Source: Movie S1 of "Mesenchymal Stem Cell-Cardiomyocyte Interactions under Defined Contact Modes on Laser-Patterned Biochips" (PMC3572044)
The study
The authors place single rat bone marrow mesenchymal stem cells and single neonatal rat cardiomyocytes together in tiny microwells, to study how one cell of each type interacts under a defined kind of contact.

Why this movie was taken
It illustrates the cell-placement method. A biochip (an elastomer membrane with through holes on a fibronectin-coated glass coverslip) sits in a deposition chamber; suspended cells are injected above it, and a weakly focused laser beam is used to exert optical force on a selected cell. Cardiomyocytes are placed first, then stem cells. Microwells are either rectangular (50 by 25 µm) or dumbbell-shaped (two 30 µm circles joined by a channel), and 40 µm deep. Single greyscale transmitted-light view, apparently without fluorescent markers. The type of the handled cell is not stated. No clock or scale bar is printed; frame interval and playback speed are not given.

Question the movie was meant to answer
How do a selected cell and its surroundings move and change in view during the laser-patterning procedure?

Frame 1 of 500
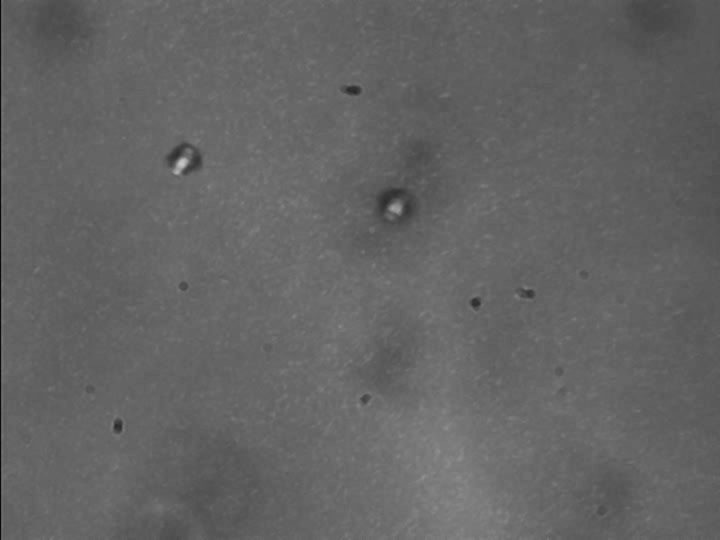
Two rounded, refractile bodies, most likely single suspended cells, sit free in the medium, well apart from each other and from anything they could attach to. Enzymatic isolation strips a cardiomyocyte or stem cell of its matrix contacts, and without adhesions to pull against, cortical actomyosin tension rounds it up. Each acts as a small lens, with a bright centre inside a dark rim, because its protein-rich cytoplasm bends light more than the medium does. That same index difference lets a weakly focused laser draw a cell toward the beam axis (gradient force) and push it along the beam (scattering force; PMC6581956), without the cell doing any work.

The experiment uses this passive force to deliver one chosen cell to a fibronectin-coated microwell, where integrins could later bind and the cell could spread and meet its single partner. Cardiomyocytes go in first, then stem cells, but shape alone does not tell me which type these are.

For now neither cell shows protrusions or spreading, and no well outline is in view, so the focus is probably in the fluid above the chip. The much smaller dark grains could be dissociation debris or dirt on the glass, and the diffuse shadows may be wells or cells at other depths. Whether either cell is already held by the laser cannot be judged from one frame.

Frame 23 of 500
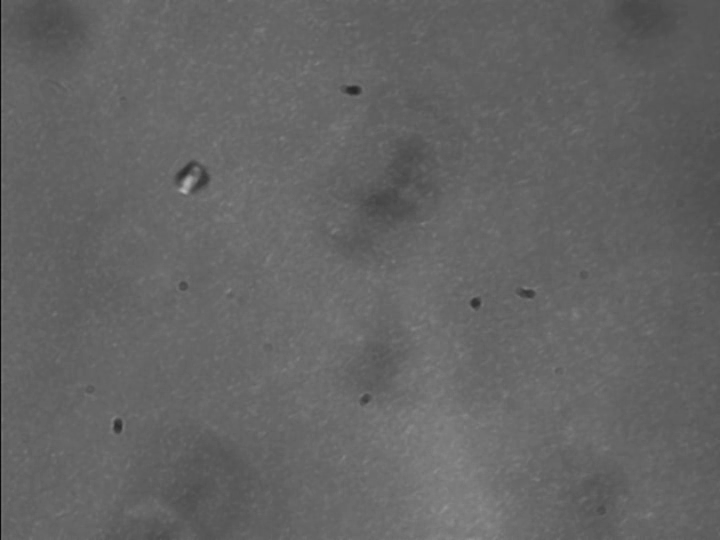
The central cell leaves the focal plane almost at once, and only the cell nearer the field's edge remains in view. The loss takes a single image step, without a visible path out. In that same step the remaining cell jumps by about half its own diameter, while the diffuse shadows shift slightly in another direction. A cut in the recording fits this best, and during the missing time the central cell could have been pushed along the beam, sunk, or been swept away.

After the jump the remaining cell stays put with only a slight jitter. That alone does not show that the laser holds it: nearly still medium would leave a free cell looking just as quiet, and it has not been steered anywhere.

It keeps its compact, slightly angular outline and bright core, with no blebbing or spreading, so no gross damage is evident. The dark grains stay fixed through the jump, so they are probably dirt in the optical path. The shadows do move, so they more likely belong to the chip or to cells at other depths.

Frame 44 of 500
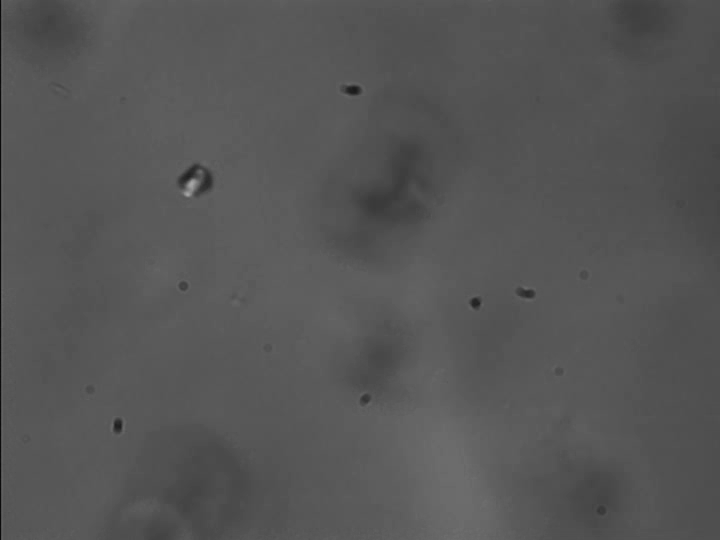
The cell remains rounded and nearly stationary, ending only about a tenth of its diameter from where it began. These small shifts go back and forth, with no sustained travel. Its dark rim and off-centre bright core persist, so it stays at nearly the same depth, with no visible swelling, blebbing or attachment.

A bright, grainy veil over the whole field switches off, on and off again, each time in a single step. If it is scattered laser light, which is a guess, the cell keeps its place both with and without it, so nothing suggests that the beam is acting on this cell. Camera gain or another change in lighting could also produce the veil. Quiet medium is enough to explain the cell's stability.

The second cell has not returned and no well is clearly visible, so there is still no evidence of delivery or cell–cell contact.

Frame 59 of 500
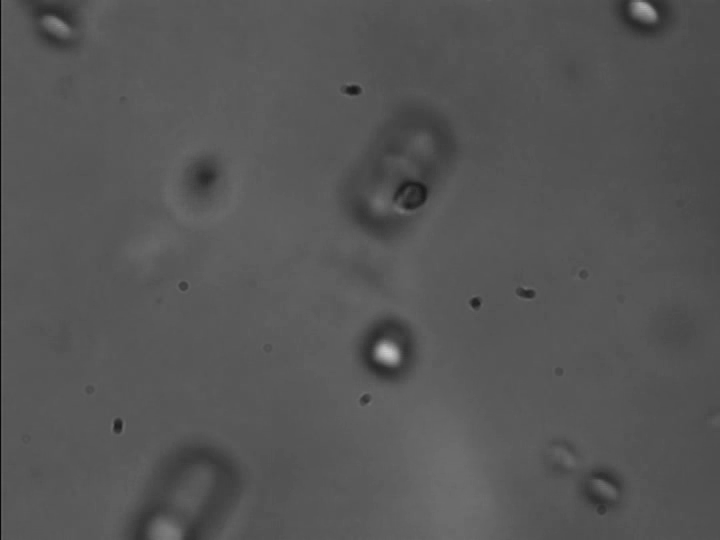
The cells sit at several depths above or within the chip, and the operator's focus now travels through them, probably downward toward the wells. The cell watched so far dims into a dark, haloed blur with little sideways movement, while other bodies sharpen together. This fits refocusing better than cell death or lysis, and it places that cell well above the chip.

A rounded cell becomes crisp within an elongated outline, and a second, similarly tilted outline appears near the field's edge. These are probably microwells of the rectangular design. The cell sharpens while the well is still soft, so it may lie above the opening or partway inside. It could be the central cell that vanished earlier, having been pushed down or sunk: it lies within about a cell diameter of that cell's first position in view, although no path links them. The other bright bodies could be further cells or features of the chip.

The diffuse shadows seen before turn out to be these wells and bodies out of focus. No cell is visibly steered, and attachment or contact cannot be judged.

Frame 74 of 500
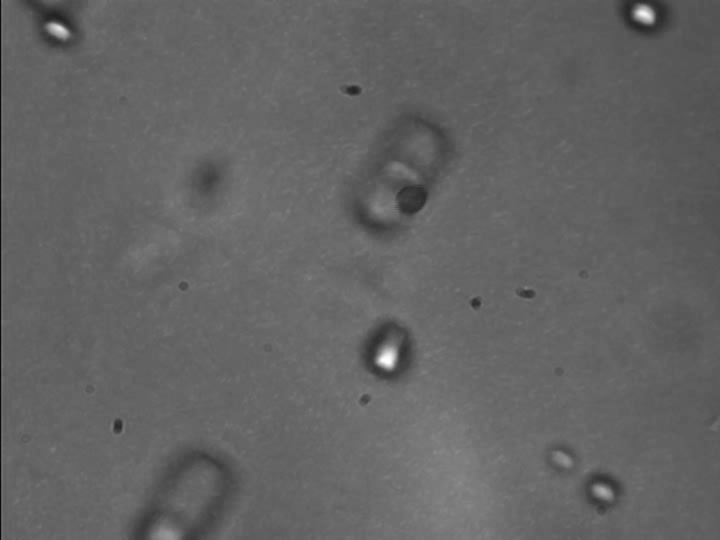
The cells hold their places while the focus settles, so most of the change reflects viewing depth rather than cell behaviour. The shift comes almost entirely at the start: the well edges and the bright bodies around them sharpen together, then hardly change. Those bodies keep their spacing, as objects resting on the chip would, but whether they are settled cells or chip features is unclear.

The rounded cell over the central well turns from a ring into an evenly dark disc while shifting only slightly. This fits the focus passing its mid-plane as the well comes into view, so it probably still lies above or high in the well; slow sinking could look similar. It has not spread, so nothing suggests integrin-based adhesion.

The well's interior now shows a bright arc partway along its length. The side walls run straight past it, without the narrowing that a dumbbell's channel would show, so the rectangular reading stands and the arc may belong to a cell already inside, out of focus. The grainy veil returns at the very end; no steering is visible yet.

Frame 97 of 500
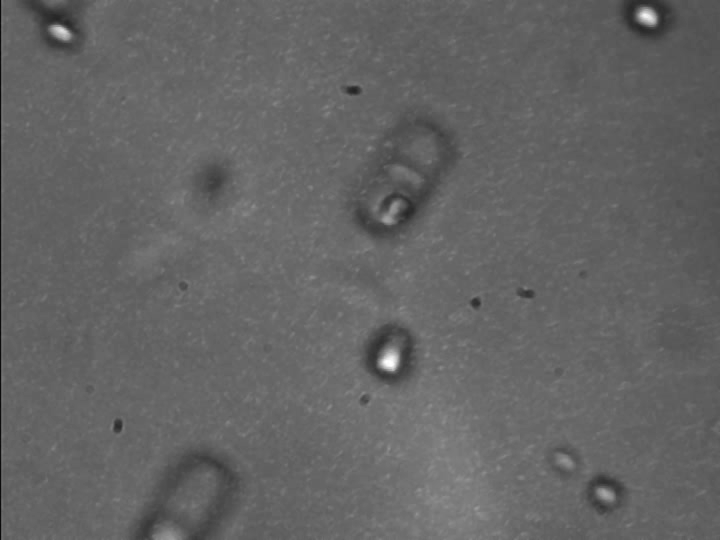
The cell at the well is now pulled sideways and probably starts to go down into it, moved by optical force rather than its own motility. Just after the grainy veil returns it jumps in one step by a little over half its diameter, about 7 µm, away from the well's side wall and into one end, then stays there. The well, the arc and the settled bodies do not move, so a stage shift cannot explain the jump. It stops almost exactly where the central cell lay in view at the start, as expected if both sit on the same beam axis. This is good evidence that the veil marks the laser, although sinking along the wall could contribute.

After the jump its even dark disc becomes a ring with a growing, lopsided bright core. The well and surrounding bodies keep nearly the same focus, so the cell itself has probably changed depth, most likely downward, perhaps also rotating.

The cell stays round, so integrin-driven spreading on fibronectin is not evident. The bright arc beside it keeps its place and could be a resident cell, but cell–cell contact cannot be claimed.

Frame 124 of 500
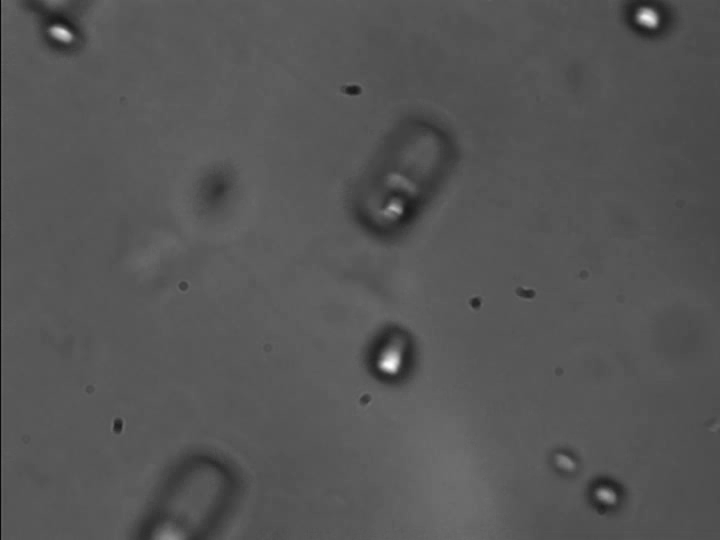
The cell at the well is now being held by a force that outweighs the pull of the surrounding medium, and this is the clearest evidence of optical trapping so far. Early on, the well and the settled bodies around it shift together by about half a cell diameter, then return as the stage moves back. The cell moves only about a third as far in view, so it slides within the well toward the bright arc and back. The blurred cell outside the well, high above the chip, travels the full distance with the stage and shows what an untrapped cell does. A cell resting on or adhering to the chip would also have travelled with it, so integrin anchorage is unlikely during this move.

The grainy veil persists throughout the move, supporting my guess that it is scattered laser light, and disappears at the end. If that is the laser being switched off, the cell remains at the same end of the well, its ring less distinct, perhaps deeper and resting.

The arc travels with the chip but ends closer to the cell. The two nearly touch in projection, but whether the arc is a resident cell remains unresolved.

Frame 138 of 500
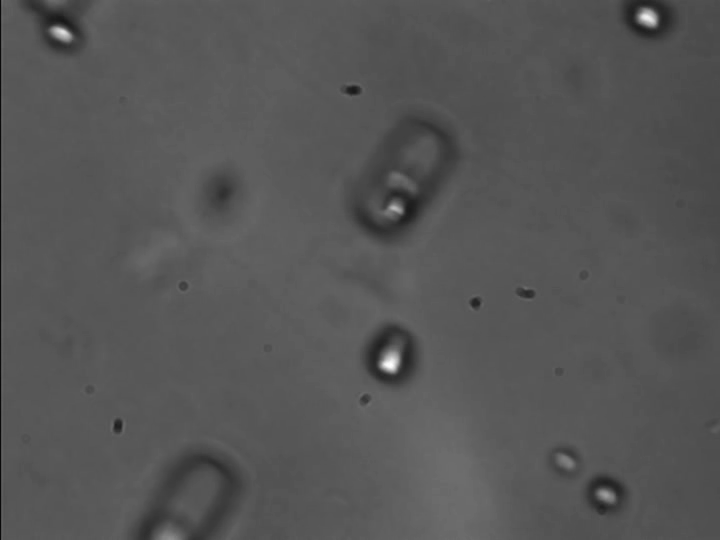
The cell in the well now keeps its place with no sign of the grainy veil. If the veil marks the laser, which is still a guess, the cell no longer needs optical force to stay there and probably rests under gravity, shielded from flow by the well walls. Its bright core and dark rim hardly change, so it is neither sinking much further nor spreading. Staying put does not show integrin attachment, because a rounded, unattached cell on the floor or against a wall would look the same.

The blurred dark body outside the well, probably the cell watched at the start, drifts slowly toward the well by roughly a quarter of a cell diameter, while the wells and bright bodies stay fixed. The stage is therefore still, and this cell is probably suspended at another depth and carried by weak flow or settling. The arc beside the well's cell does not change, so contact remains unproven.

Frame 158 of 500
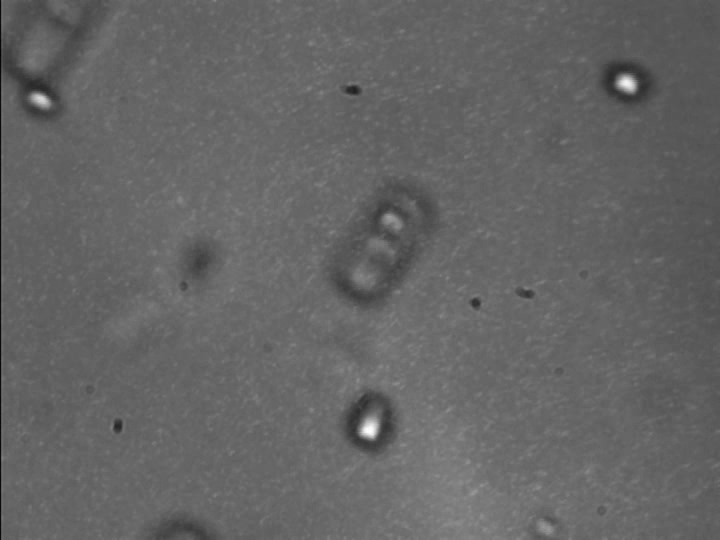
The cell in the well is being moved lengthwise from one end, past the bright arc, toward the other, with the laser probably holding it while the stage carries the chip. The grainy veil returns first. Then the wells and settled bodies travel together by about two cell diameters, while this cell shifts by less than half a diameter in view. That small lag fits drag pulling against an optical trap. A cell anchored to fibronectin through integrins would have travelled with the chip, so its earlier rest was probably gravitational and reversible. Its core dims during the transfer and then brightens as a compact disc, suggesting a change in depth or tilt, still without spreading.

The bright arc moves with the well. It fades as the handled cell crosses it and reappears behind, as it would if the handled cell passed overhead and interfered with its light. The well's sides stay straight at the arc, so a dumbbell's waist is unlikely; a resident cell lying deeper fits better.

The dark blurred cell outside moves the full distance with the chip. It was in sharp focus earlier when the chip was far out of focus, so it is probably suspended high above and carried with the medium, which the stage moves along with the chip.

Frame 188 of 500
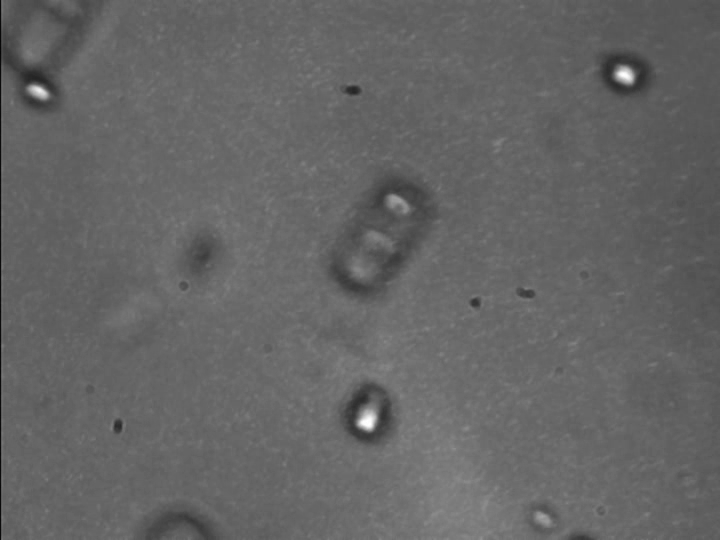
The cell completes its passage into the other end of the well and stays there, which is what placing two cells in one well requires. Early in the interval it moves about three-quarters of a cell diameter farther from the bright arc and reaches the end wall, while the chip shifts slightly the opposite way. Optical holding during the stage move, perhaps with some active pulling, explains this better than motility, which is slower and would need adhesion.

When the chip then moves back, the cell lags, ending a little under half a diameter from its closest approach to the end wall. It is therefore still not firmly anchored by integrins. The grainy veil stays on throughout, its texture fluctuating but its brightness steady, so if it marks the laser the cell has not been released.

The cell's core becomes a slanted oval and its dark rim merges with the well's shadow. Tilt, depth or wall optics are likelier than spreading, which normally takes far longer. The arc stays put within the well, and cell–cell contact is unproven. The blurred dark cell outside again follows the chip, as a suspended cell carried with the medium would.

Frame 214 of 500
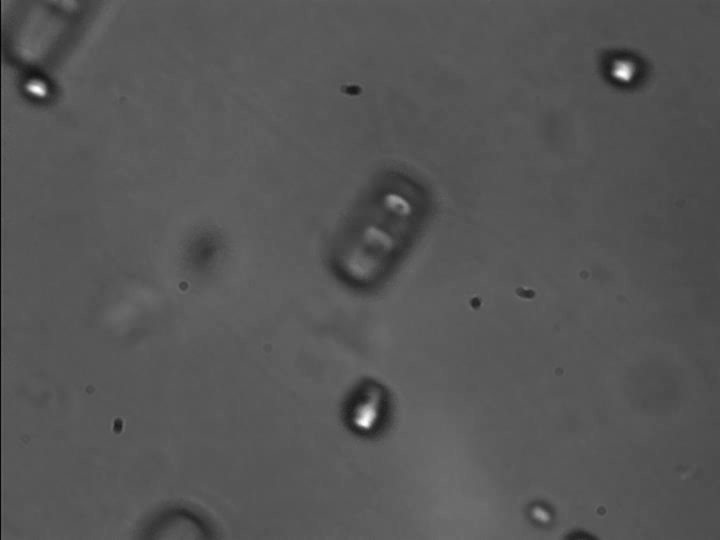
The cell remains at the second end of the well, still rounded and probably not anchored. Partway through, the wells and settled bodies shift together by roughly an eighth of a cell diameter, while the cell ends in the same place in view, leaving it slightly nearer the bright arc. The slip is small, but it repeats the earlier pattern of a held cell with the chip sliding past it, so firm integrin attachment is still unlikely.

The grainy veil vanishes briefly, returns before this small move, strengthens in texture, then vanishes again. If it marks the laser, the operator is making a final adjustment and then releasing the cell. The cell does not drift in either veil-free moment, as expected of one resting under gravity and sheltered by the walls.

Its bright core now looks more like a crescent around a darker spot, which may reflect slight rotation or depth change; no protrusions are evident. The arc persists and is probably a resident cell out of focus, but contact between the two cannot be claimed.

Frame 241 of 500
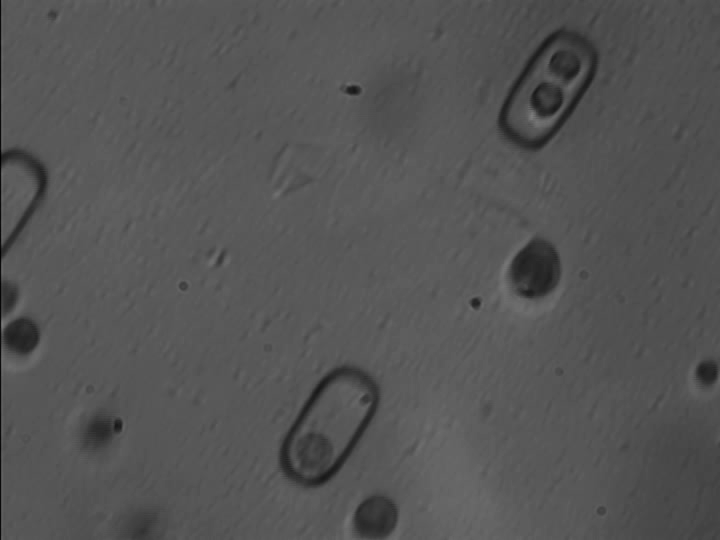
The handled cell now clearly shares its well with a second rounded cell, so the chip holds a closely spaced pair. As the focus shifts, the bright arc resolves into a separate disc with its own rim, a resident cell in the middle of a straight-sided, rectangular well. Taking the well as 50 by 25 µm, both cells measure about 13 µm and their edges lie within a few micrometres. If the loading order holds, the resident is a cardiomyocyte and the newcomer a stem cell, but the images cannot confirm this.

The stage then carries the chip about seven cell diameters. Both cells travel with it and keep their spacing, unlike the earlier lag, and the grainy veil is absent, so the newcomer has probably been released from the laser. Gravity and wall shelter suffice; neither cell has spread, and closely apposed outlines would not prove membrane contact or junctions.

The bodies outside sharpen into grainy discs, probably cells stranded on the membrane. A neighbouring well enters view holding one rounded cell at its end, a possible next target.

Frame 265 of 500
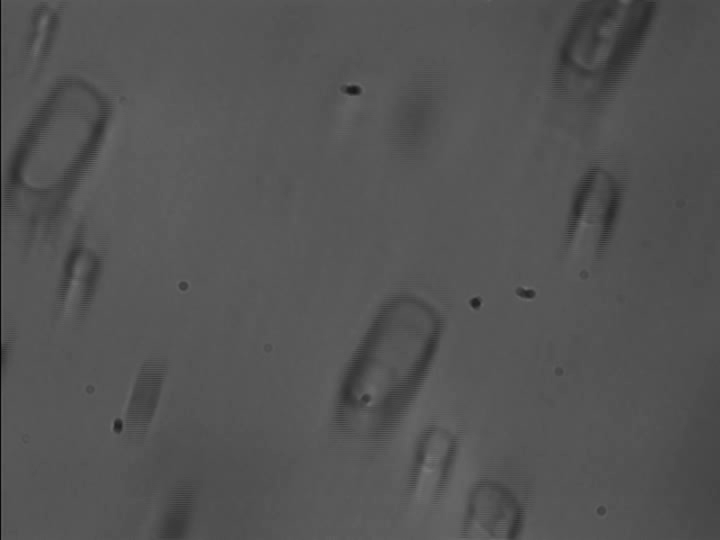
The paired cells ride with the chip through two stage moves in opposite directions and keep their spacing through the first, which strengthens the view that the newcomer is out of the laser and resting beside the resident. The first move carries them almost four cell diameters, about 50 µm, one way. The second returns them faster and farther, so every outline is smeared by the end. Gravity and the well walls are enough to retain them; integrin adhesion is not needed to explain it.

Between the moves, refocusing turns both cells from dark discs into bright-cored rings together. They therefore probably lie at similar depths, side by side rather than stacked, in a position where membranes could later touch. Both remain round before the last move blurs them, so spreading or junction formation is not evident.

The stranded cells outside brighten with the same refocusing, so this is lensing rather than a physiological change. The neighbouring well that the stage now brings back lies where the singly occupied well should be, relative to the pair, so its resident is probably still inside and hidden by motion blur. Dark blurred bodies beside it are probably suspended cells; none is visibly trapped.

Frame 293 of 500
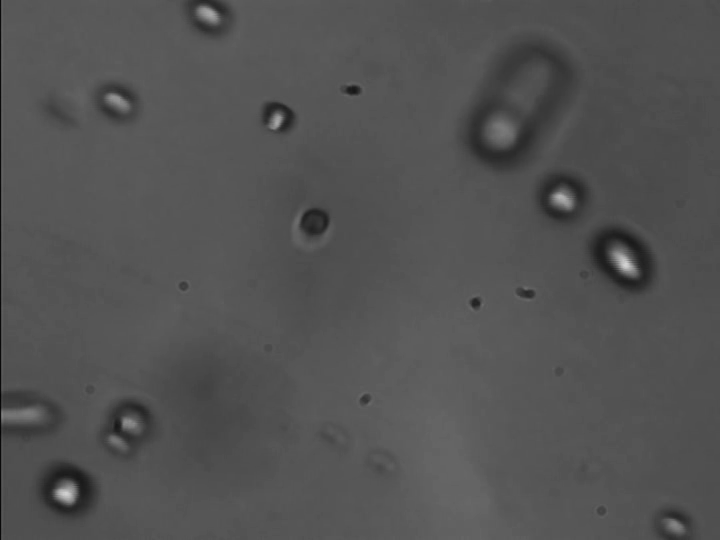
The search has probably reached a possible next cell, one suspended above the chip and still governed by fluid rather than the laser. As the large stage move ends, a blurred dark body slides about three cell diameters while the wells and stranded cells barely shift. A second rounded cell travels the same way, roughly half as far. Residual flow that slows toward the chip would explain this, with the farther-moving cell higher up.

When the stage then steps by about two diameters, both travel roughly with the chip, so neither is being held in place. The focus meanwhile rises: the chip blurs, stranded cells become bright-cored, and the higher cell sharpens into a dark disc. It then stays nearly still, but no grainy veil appears, and quiet medium would suffice.

One rounded cell is now clear at the end of its well, in the same place as the resident seen before the stage moves, so it stayed put through all of them. It would make a suitable partner, though its type is unknown.

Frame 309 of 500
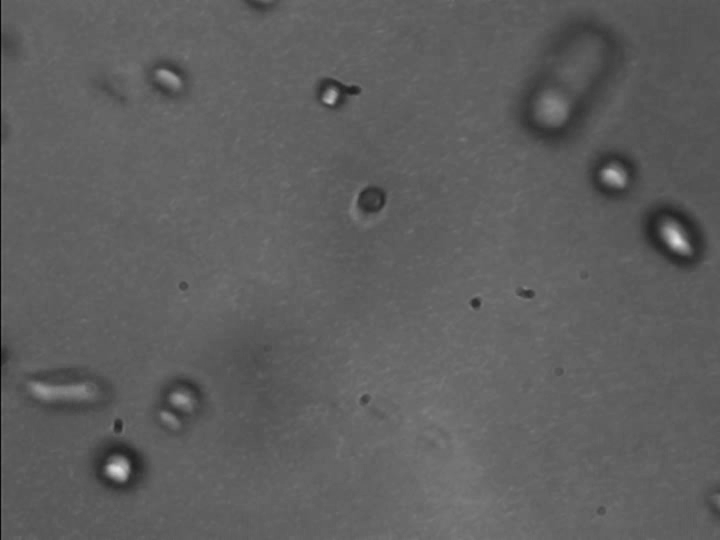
The suspended cell is being carried with the medium into position, and the laser may be switching on as the interval ends. Early on, the chip moves about two cell diameters and then stops. The cell at first keeps pace, overshoots by roughly a third of its diameter, eases back by nearly as much and then holds almost still. A trapped cell would have stayed put while the chip slid past it, so this cell was almost certainly free during the move. The overshoot fits residual flow that dies away quickly.

The grainy veil returns only at the end. If it marks the laser, as I have guessed, the operator has brought a chosen cell near the beam, but no pull is visible yet.

The cell remains a sharp dark disc above the blurred chip, so it is sinking little, and its round outline fits a cell without adhesions. The resident stays at the end of its well. The apparent tail on a small stranded body is fixed dirt overlapping it, not a protrusion.

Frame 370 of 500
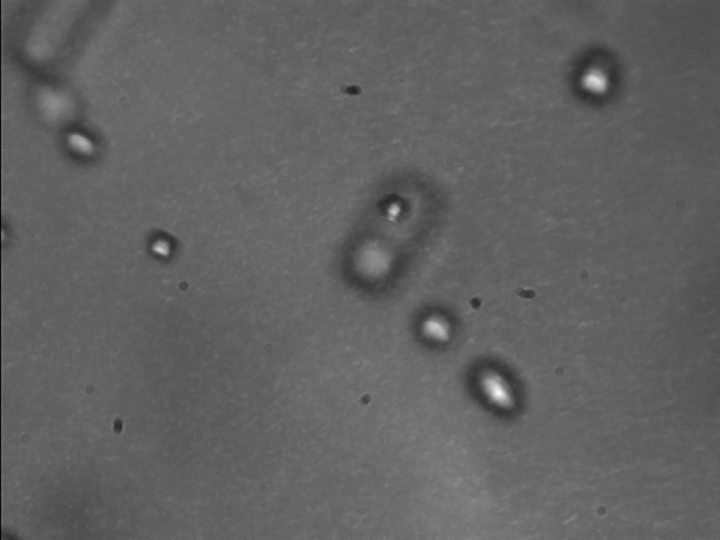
The suspended cell is now held by the laser while the stage brings its intended well, with the resident inside, underneath it. At first the cell moves about one diameter, nearly keeping pace with a small chip shift, either still carried by the medium or being drawn into the beam. It then settles at the same place in view where the first handled cell was held. The chip travels on for roughly ten diameters, more than 100 µm, while the cell stays within about a third of a diameter. A free cell went with the chip in the last interval, so the contrast, with the grainy veil present, strongly supports trapping.

The cell crosses the well's edge, passes over the resident in projection, nears the side wall and ends toward the empty end after a small stage reversal. Once over the well, its dark disc gains a bright core while the chip's focus hardly changes. It is probably being pushed down by the laser or sinking, although light bent by the well could contribute. It remains much sharper than the resident, so it is probably still higher up. Both look round, and neither contact nor adhesion is shown.

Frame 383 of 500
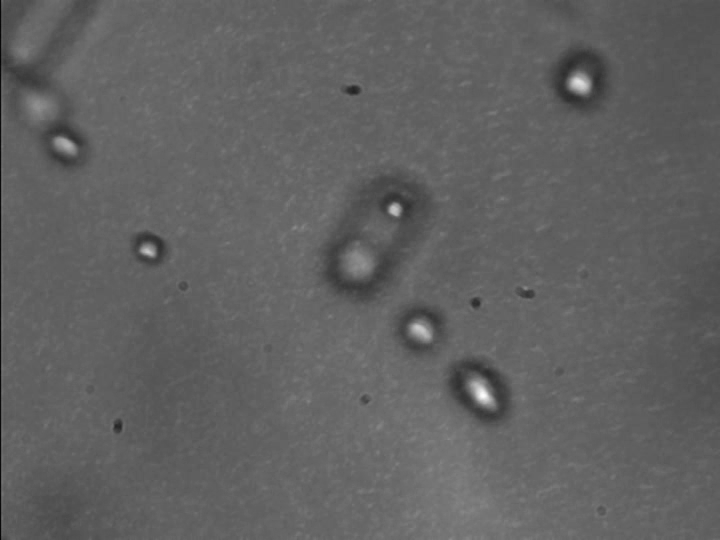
The laser still appears to hold the cell while the operator centres it across the empty half of the well. Over the first half of the interval, the chip and resident slide sideways together by about half to two-thirds of the held cell's diameter, then ease back a little. The held cell barely moves in view, so relative to the well it shifts from near one side wall to about the long midline, ending slightly farther from the resident. This repeats the lag expected of an optical trap and argues against adhesion to the wall, and the grainy veil persists.

The cell's irregular bright core becomes a compact round spot while the stranded cells keep their focus. It may have sunk slightly or rotated, but light bent less by the nearby wall could do the same. It is still sharper than the resident, so it probably lies higher. The two remain apart in projection, and neither visibly spreads.

